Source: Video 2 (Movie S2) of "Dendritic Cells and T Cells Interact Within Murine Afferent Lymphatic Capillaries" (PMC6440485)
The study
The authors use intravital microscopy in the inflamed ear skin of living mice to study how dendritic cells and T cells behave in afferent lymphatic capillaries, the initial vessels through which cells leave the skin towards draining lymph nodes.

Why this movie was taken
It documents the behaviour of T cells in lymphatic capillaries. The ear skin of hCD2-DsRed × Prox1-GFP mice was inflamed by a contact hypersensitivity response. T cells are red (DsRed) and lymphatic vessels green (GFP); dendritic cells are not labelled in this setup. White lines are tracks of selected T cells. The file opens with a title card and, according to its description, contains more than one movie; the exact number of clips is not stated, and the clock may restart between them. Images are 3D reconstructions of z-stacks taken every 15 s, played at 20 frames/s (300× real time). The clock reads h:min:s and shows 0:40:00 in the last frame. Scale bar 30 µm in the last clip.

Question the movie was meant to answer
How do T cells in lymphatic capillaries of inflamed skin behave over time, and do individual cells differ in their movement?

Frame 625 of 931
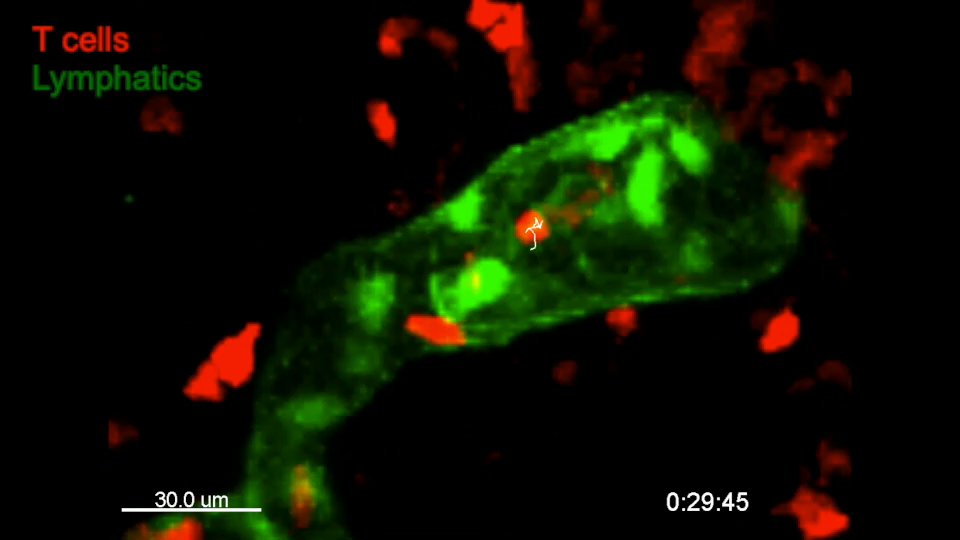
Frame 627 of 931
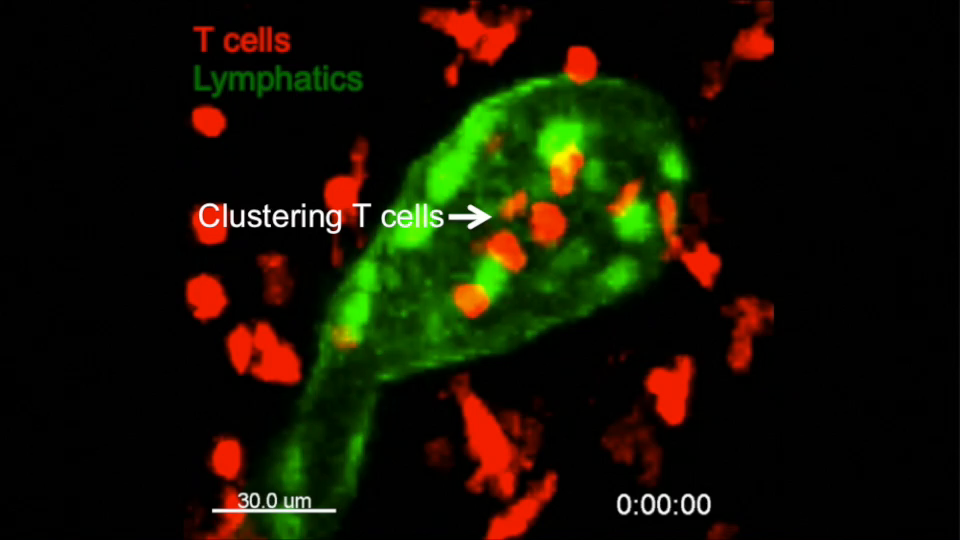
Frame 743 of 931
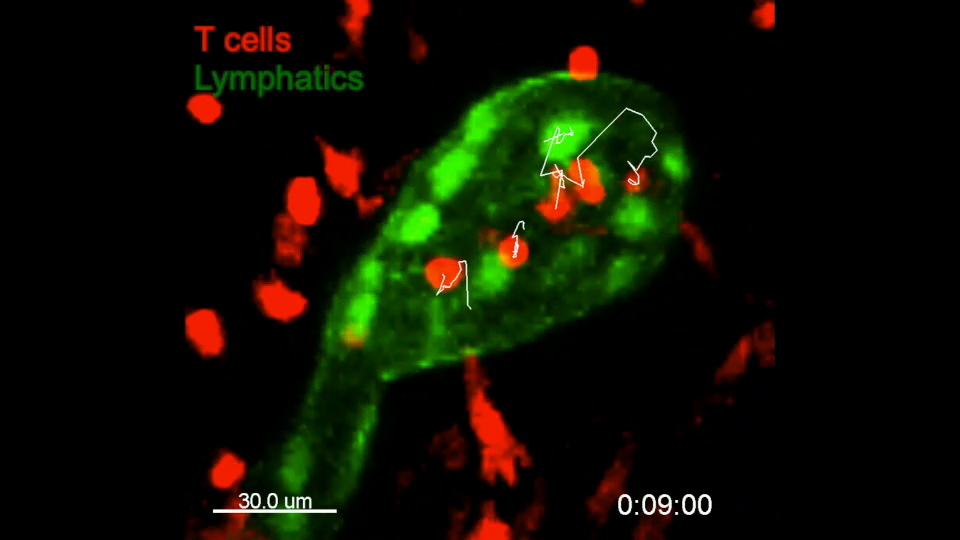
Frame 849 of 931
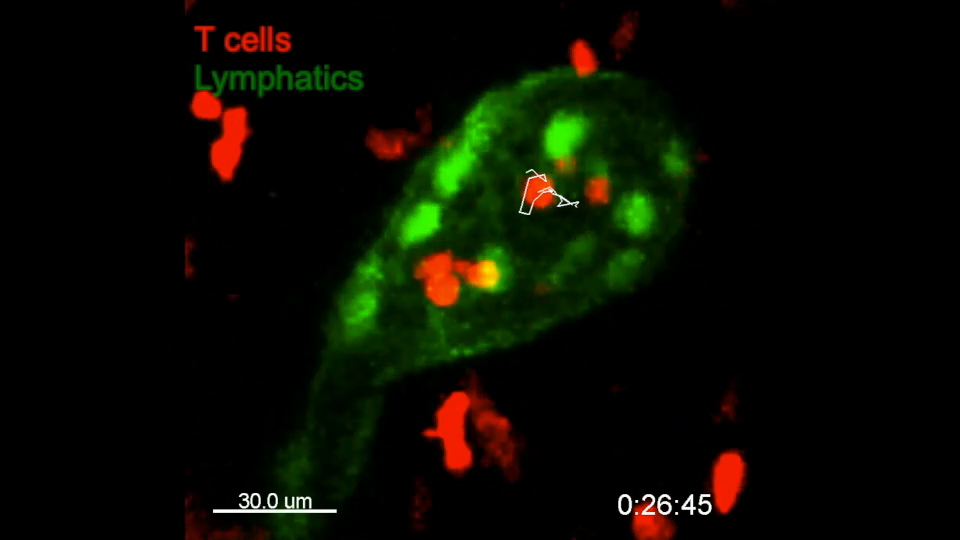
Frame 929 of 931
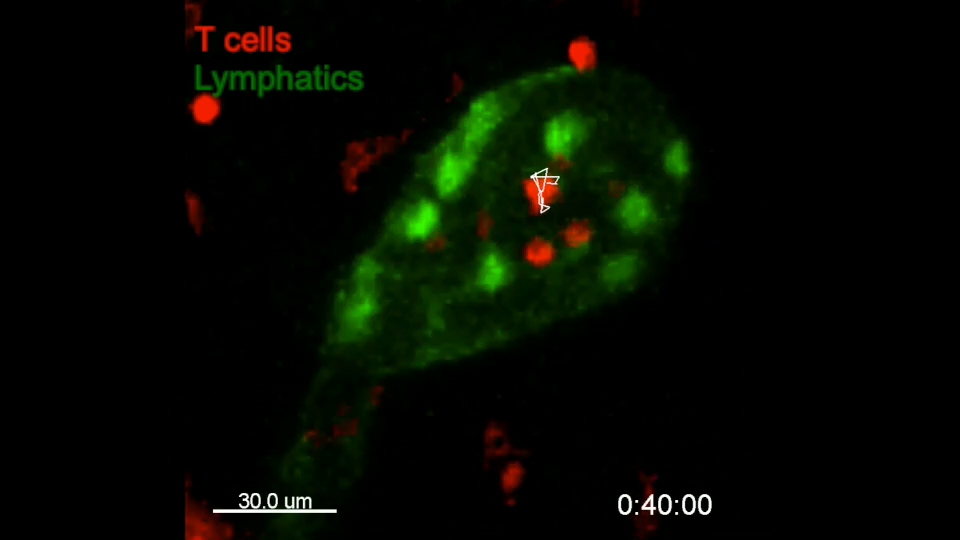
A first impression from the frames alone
Interstitial T cells may pass through a lymphatic capillary and return to the skin. Seen: a bright T cell straddles the upper border, lies hourglass- or strip-shaped along the inner wall near 22:45, and is outside the opposite side by about 25:40. It later overlaps the bulb again, meets the luminal cells and leaves by about 34:45. In the second capillary a cell bends around an endothelial body on its way across. Inference: the capillary could act as a place T cells enter, sample and leave, not only a one-way drain. The alternative is crawling over the outer surface. The traversing cell looks larger and brighter than the resident luminal cells, which could mean it is shallower.

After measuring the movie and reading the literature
T cell crosses lymphatic outline twice; depth unproven
In inflamed mouse ear skin one bright T cell appears to move across the outline of a lymphatic vessel and out again twice within about 15 minutes, but the flattened movie cannot show whether it went through the vessel or merely over or under it, and the authors already report T cells leaving such vessels back into skin.

The test that would decide this, orthogonal sections of the z-stacks, cannot be run on the published file. The claim that T cells pass through the capillary is therefore untested here: 0 of 4 border crossings can be placed in depth.

The movement is real. In the third clip one bright T cell reaches the upper wall of the blind-ended capillary at about 20:30, lies wholly over it from 21:50 to 24:50, and is outside the opposite side by 26:10. It turns in the tissue, comes back over the lower wall from about 28:00, passes the luminal T cells, and leaves over the upper border between 34:10 and 35:30. That is one cell and two passes in projection. Its identity is less certain at 26:10-26:30 and while it merges with others at 29:30-31:30. Drift or splicing does not explain it. A less certain passage occurs in the second clip.

The movie behaves like a maximum projection, so colour gives no depth. I lean only slightly, 55 to 40, towards the cell passing over or under the vessel. All four straddles last about 0.7-1.3 minutes, below the 2-5 minutes the authors give for egress, and mean speed does not fall at the wall. Several measurements go the other way: body-and-tail shapes at both entries, single slow steps at two borders, and a second-clip exit of about 2 minutes, within the published range. The duration comparison was not calibrated on the known exits in Movie S8. Cell size proved uninformative and I dropped it.

The biology is largely the authors' own. They report T cells leaving capillaries in both inflammation models, show it in Fig. 4 and Movie S8, quantify it in the DTH model at about 5-10% of intralymphatic T cells in 45 minutes, and argue for revising the one-way view. Fig. 1E does not mark the crossing cell. A contemporary review had asked whether cells exit and re-enter; a later review repeats the exit finding. In vitro, CD4 T cells cross lymphatic endothelium mainly inwards.

What would be new is one cell followed through entry, passage and exit. I did not find it in the searches made, but this movie does not show it, and 0 of 2 other movies examined at sampled times contained it. The observation stands, the interpretation is open, and most of its conclusion is in the source paper.

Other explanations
1. True entry, luminal passage and exit, about 40%. For: authors document T-cell exit in CHS and DTH and S8 shows it; T-cell entry is established; tail shapes at both entries; clip 2 exit about 2 min. Against: four short border passages by one cell in 15 min; no depth evidence. 2. Mixed: some borders crossed and others only overlapped, or two cells joined at the identity gaps (26:10-26:30, 29:30-31:30), about 5%. 3. Drift or splicing as the cause of the movement: not supported; endothelial bodies stay nearly in place and frames change throughout after the opening hold. Display leakage of red into green (about 30 grey levels) does not create the path.

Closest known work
Nearest: PMC6440485 (source, passages opened): T cells exit capillaries back into skin, shown and quantified; what is left is one cell followed through entry, passage and exit, which this movie does not prove. PMC6426755 (passages opened): asks whether crawling lets DCs or T cells exit and re-enter lymphatics to sample tissue, not yet reported in initial lymphatics; same idea without data. PMC8161367 (passages opened): later review restating that T cells, not DCs, exit. PMC5431648 (passages opened): in vitro, CD4 T cells cross lymphatic endothelium mainly basal to luminal, CD8 in both directions; different system. Other search hits were seen as abstracts only.

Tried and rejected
Green occlusion as a depth cue: the rendering behaves like a maximum projection. Red brightness: crosser and residents both near 240. Area deficit on overlap: several cells merge. Cell size: pooled medians (40 µm2 over vessel, 68 µm2 outside) include fragments, merges and the crosser itself, and its own area falls and recovers without matching the border, so I dropped size as evidence. Automatic tracking in clip 2: blob area jumps from 26 to 101 µm2 through merging. Border-straddling blobs in S3: mean 0.76 per frame, includes apparently stationary cells, says nothing about passage.

